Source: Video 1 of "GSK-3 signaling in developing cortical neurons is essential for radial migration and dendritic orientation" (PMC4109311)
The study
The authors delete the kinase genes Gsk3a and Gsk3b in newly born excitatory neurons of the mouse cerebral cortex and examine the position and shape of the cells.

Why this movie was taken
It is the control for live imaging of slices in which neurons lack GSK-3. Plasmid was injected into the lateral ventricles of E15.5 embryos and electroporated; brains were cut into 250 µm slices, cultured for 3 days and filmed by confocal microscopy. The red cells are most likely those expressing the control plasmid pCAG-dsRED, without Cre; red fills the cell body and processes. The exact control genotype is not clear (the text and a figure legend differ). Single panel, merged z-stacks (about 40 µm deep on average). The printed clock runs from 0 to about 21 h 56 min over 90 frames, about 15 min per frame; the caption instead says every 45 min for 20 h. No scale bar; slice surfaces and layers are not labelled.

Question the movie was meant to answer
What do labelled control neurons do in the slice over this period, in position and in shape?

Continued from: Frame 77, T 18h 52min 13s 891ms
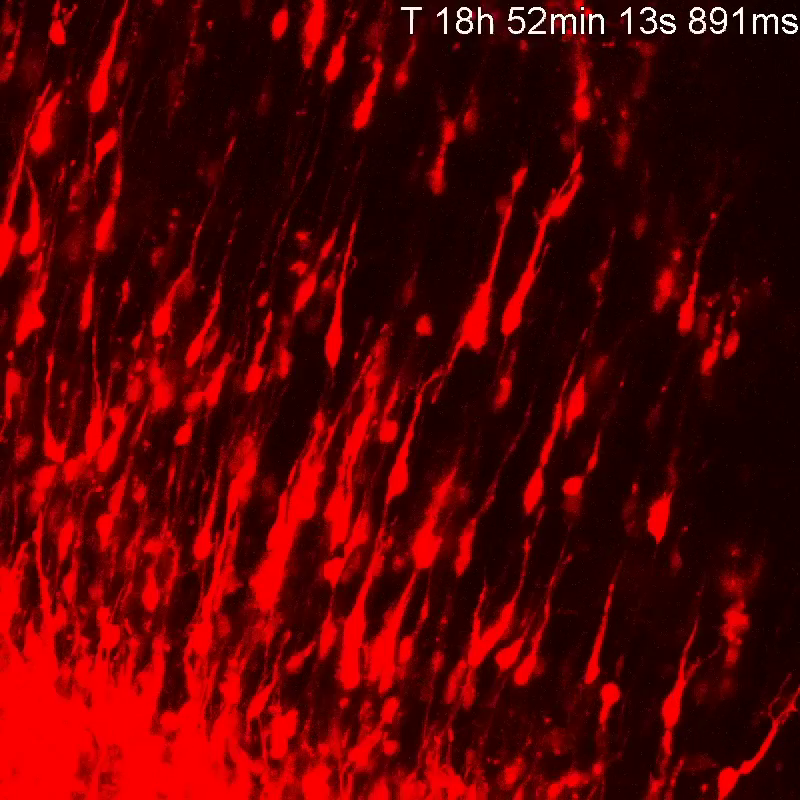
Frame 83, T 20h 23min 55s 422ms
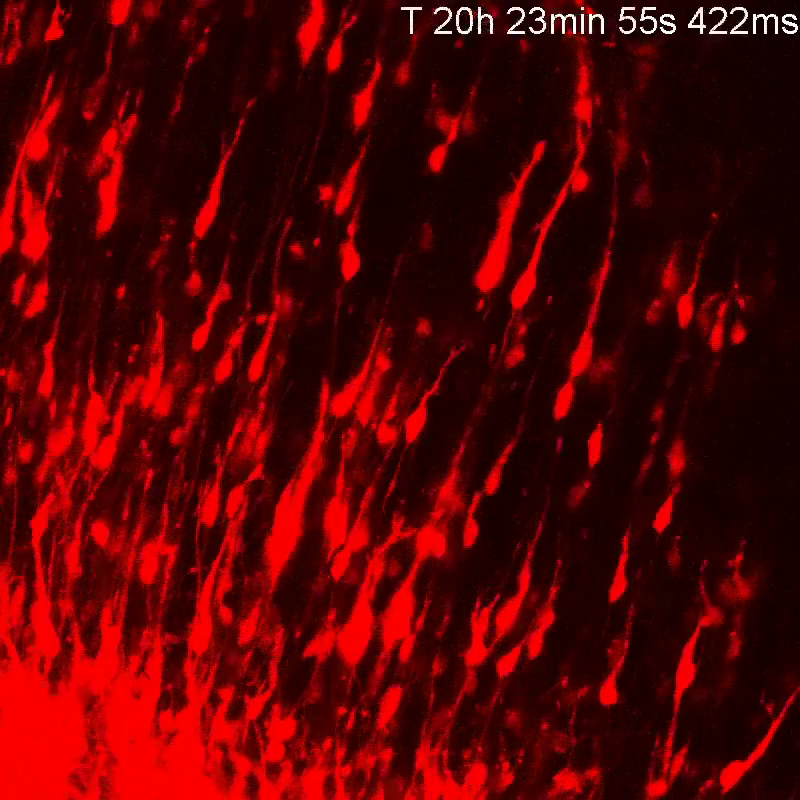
The neurons keep stepping out of phase, and the stalled midway pair moves again: one keeps its soma almost still until 19 h 38 min, then advances about a length and closes on its tip, while its partner gains less ground. Their standstill was therefore another pause. The neuron whose very long process had waited so long is still running, adding more than one soma length by 19 h 38 min and less afterwards.

The neuron with the kinked process, closer to the border, also climbs mostly before 19 h 38 min while the process ahead shortens, as expected if dynein reels the nucleus toward an anchored tip. Two other midway neurons advance in both halves, and the rear one draws up close behind the leader, probably on a shared radial route. Elsewhere one apparent soma resolves into a leader that advances and a follower that lags.

Near the lateral border, the rounded soma that had slid back stays put but projects an outward process by the end, so a rounded shape need not mean arrest. The isolated rounded cell, however, fades in place, consistent with decline or movement out of depth.

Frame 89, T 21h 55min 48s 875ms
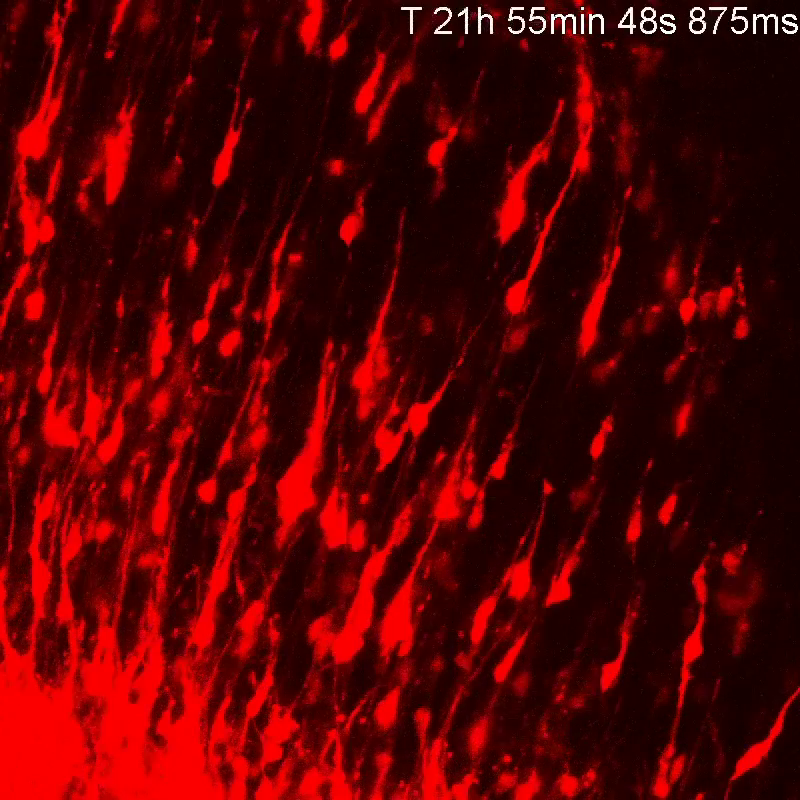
The neurons end the recording still stepping out of phase. In the prominent midway pair, one moves its soma about a length outward across both halves of the interval while its tip extends; its partner stays put with a long process already in place. Having a leading process is therefore not sufficient for nuclear advance, so coupling or traction may also be limiting.

Nearer the crowded zone, a neuron in a blurred cluster greatly lengthens its process by 21 h 9 min and shifts its soma mainly afterwards. An outer neuron likewise advances mostly late, ending close behind a short, forked process. These sequences again fit dynein pull with rear actomyosin, though neither is visible. A neuron toward the lateral edge gains ground in both halves.

The leader and follower now form one continuous spindle, probably by overlapping. Several far cells barely move, leaving pause or arrival unresolved. The control baseline is thus sustained, intermittent outward migration with repeated remodelling of leading processes.

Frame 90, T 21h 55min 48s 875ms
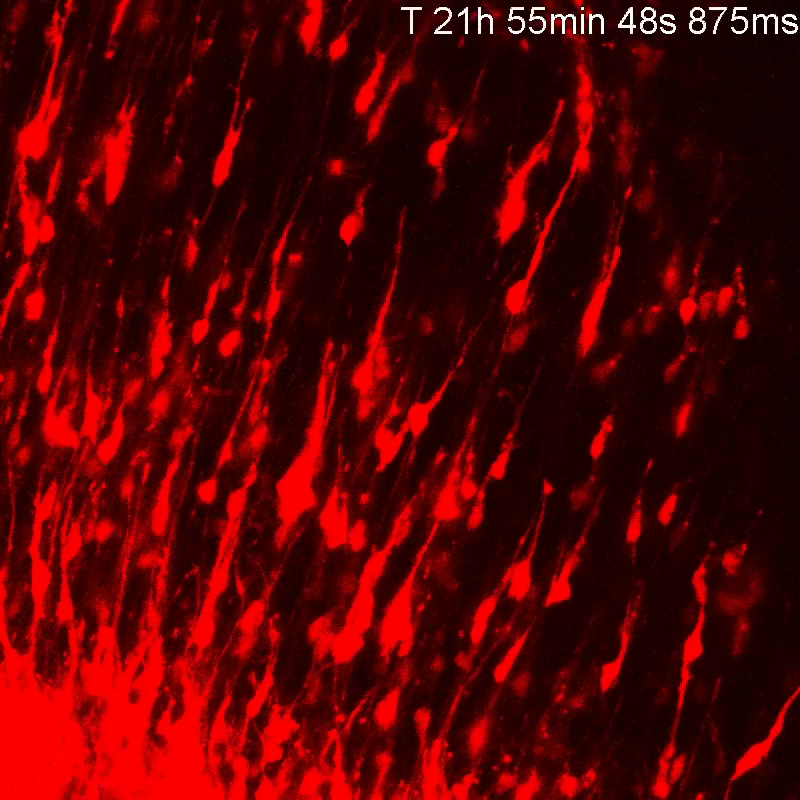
The neurons show no new step here, and none should be expected: the clock has not advanced, and every soma and leading process keeps its place and outline, so this is the last time point shown again. The stillness is therefore not a pause or arrival, and says nothing about migration.

The final state does show that the cohort is still in transit. Neurons just outside the crowded zone remain spindle-shaped, with outward leading processes of very different lengths, as expected if each is at its own phase of the cycle of process growth and nuclear advance. The prominent midway pair still has long processes ahead, probably with microtubules along which dynein could pull the nucleus, but whether the stalled partner would have moved is unknown. The recording also ends too early to tell arrival from pausing among the farthest cells.

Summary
Newborn cortical neurons climb toward the probable pia by extending a leading process, then moving the nucleus into it. In other studies dynein pulls the nucleus, with actomyosin contraction at the rear or in the leading process (PMC5331215). At 0 h, labelled neurons leave a crowded zone, probably germinal and intermediate, many with branched or oblique processes. Runs and waits coexist throughout. One faint neuron covers about eight soma lengths in the first 5 h 15 min, then stalls; another covers about ten between 8 h 15 min and 14 h 18 min. Others hold their soma for hours, then step, while some dismantle their process without moving. From 13 h to 18 h 52 min, new spindle-shaped neurons leave the border, and one with a very long process finally advances two to three lengths. By 21 h 56 min the saturated crowded zone has shrunk steadily from about 11% to 2% of the field and the tissue beyond holds more aligned, outward-pointing neurons, consistent with the zone partly emptying into the plate. A few cells that lose their processes round up, shrink and fade in place.

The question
Labelled control neurons migrate outward, individually and in steps, while repeatedly lengthening, shortening and sometimes rebranching their leading processes; most tracked migrants are or become spindle-shaped. The movie answers this clearly in qualitative terms. The 0 h, 12 h 47 min and 21 h 56 min frames show the shift in the population, and the sequences around 7 h 30 min to 8 h 15 min and 17 h 20 min to 18 h 52 min show soma steps. The fastest runs average about one and a half to two soma lengths per hour.

It answers only partly how fast and how far neurons go: there is no scale bar, layers are unmarked, images renew every 45 minutes and cells overlap in depth. Arrival cannot always be separated from pausing: the fast early neuron stalls among the farthest cells, takes one step after about 3 h 45 min, then stays put for the last ten hours. One control slice, of uncertain genotype, cannot show what GSK-3 does.

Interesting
1. A long leading process does not guarantee a soma step: one of the prominent pair keeps its soma nearly still from about 7 h 30 min to 15 h behind a process that is long for much of that time, then alternates steps with pauses. Nuclear coupling or tip adhesion may be the limit; neurons with reduced LIS1 or cadherin function also extend processes without moving the nucleus (PMC4920171). Confidence is high for the behaviour, low for the cause. Label centrosome, nucleus and microtubules, film every few minutes, and inhibit dynein or myosin II locally.

2. Neurons in file keep their order and advance by similar amounts until 17 h 20 min, then lose step by 18 h 52 min, when the last soma appears to slide back about one length. They may share a radial fibre but time their steps individually, and a nucleus may slip if traction lapses. Confidence is moderate for timing, low to moderate for the slip, low for a shared fibre. Label glia separately and correlate step times.

3. Many neurons have short or lost processes near 8 h 15 min, whereas long, straight ones are common later. Some of the early ones shrink in place, so new arrivals may be replacing cells that arrest, die or leave the imaged depth; repolarisation or recovery from slicing could also contribute. Confidence is low. Track sparse cells in three dimensions, vary light dose, and include a death marker.

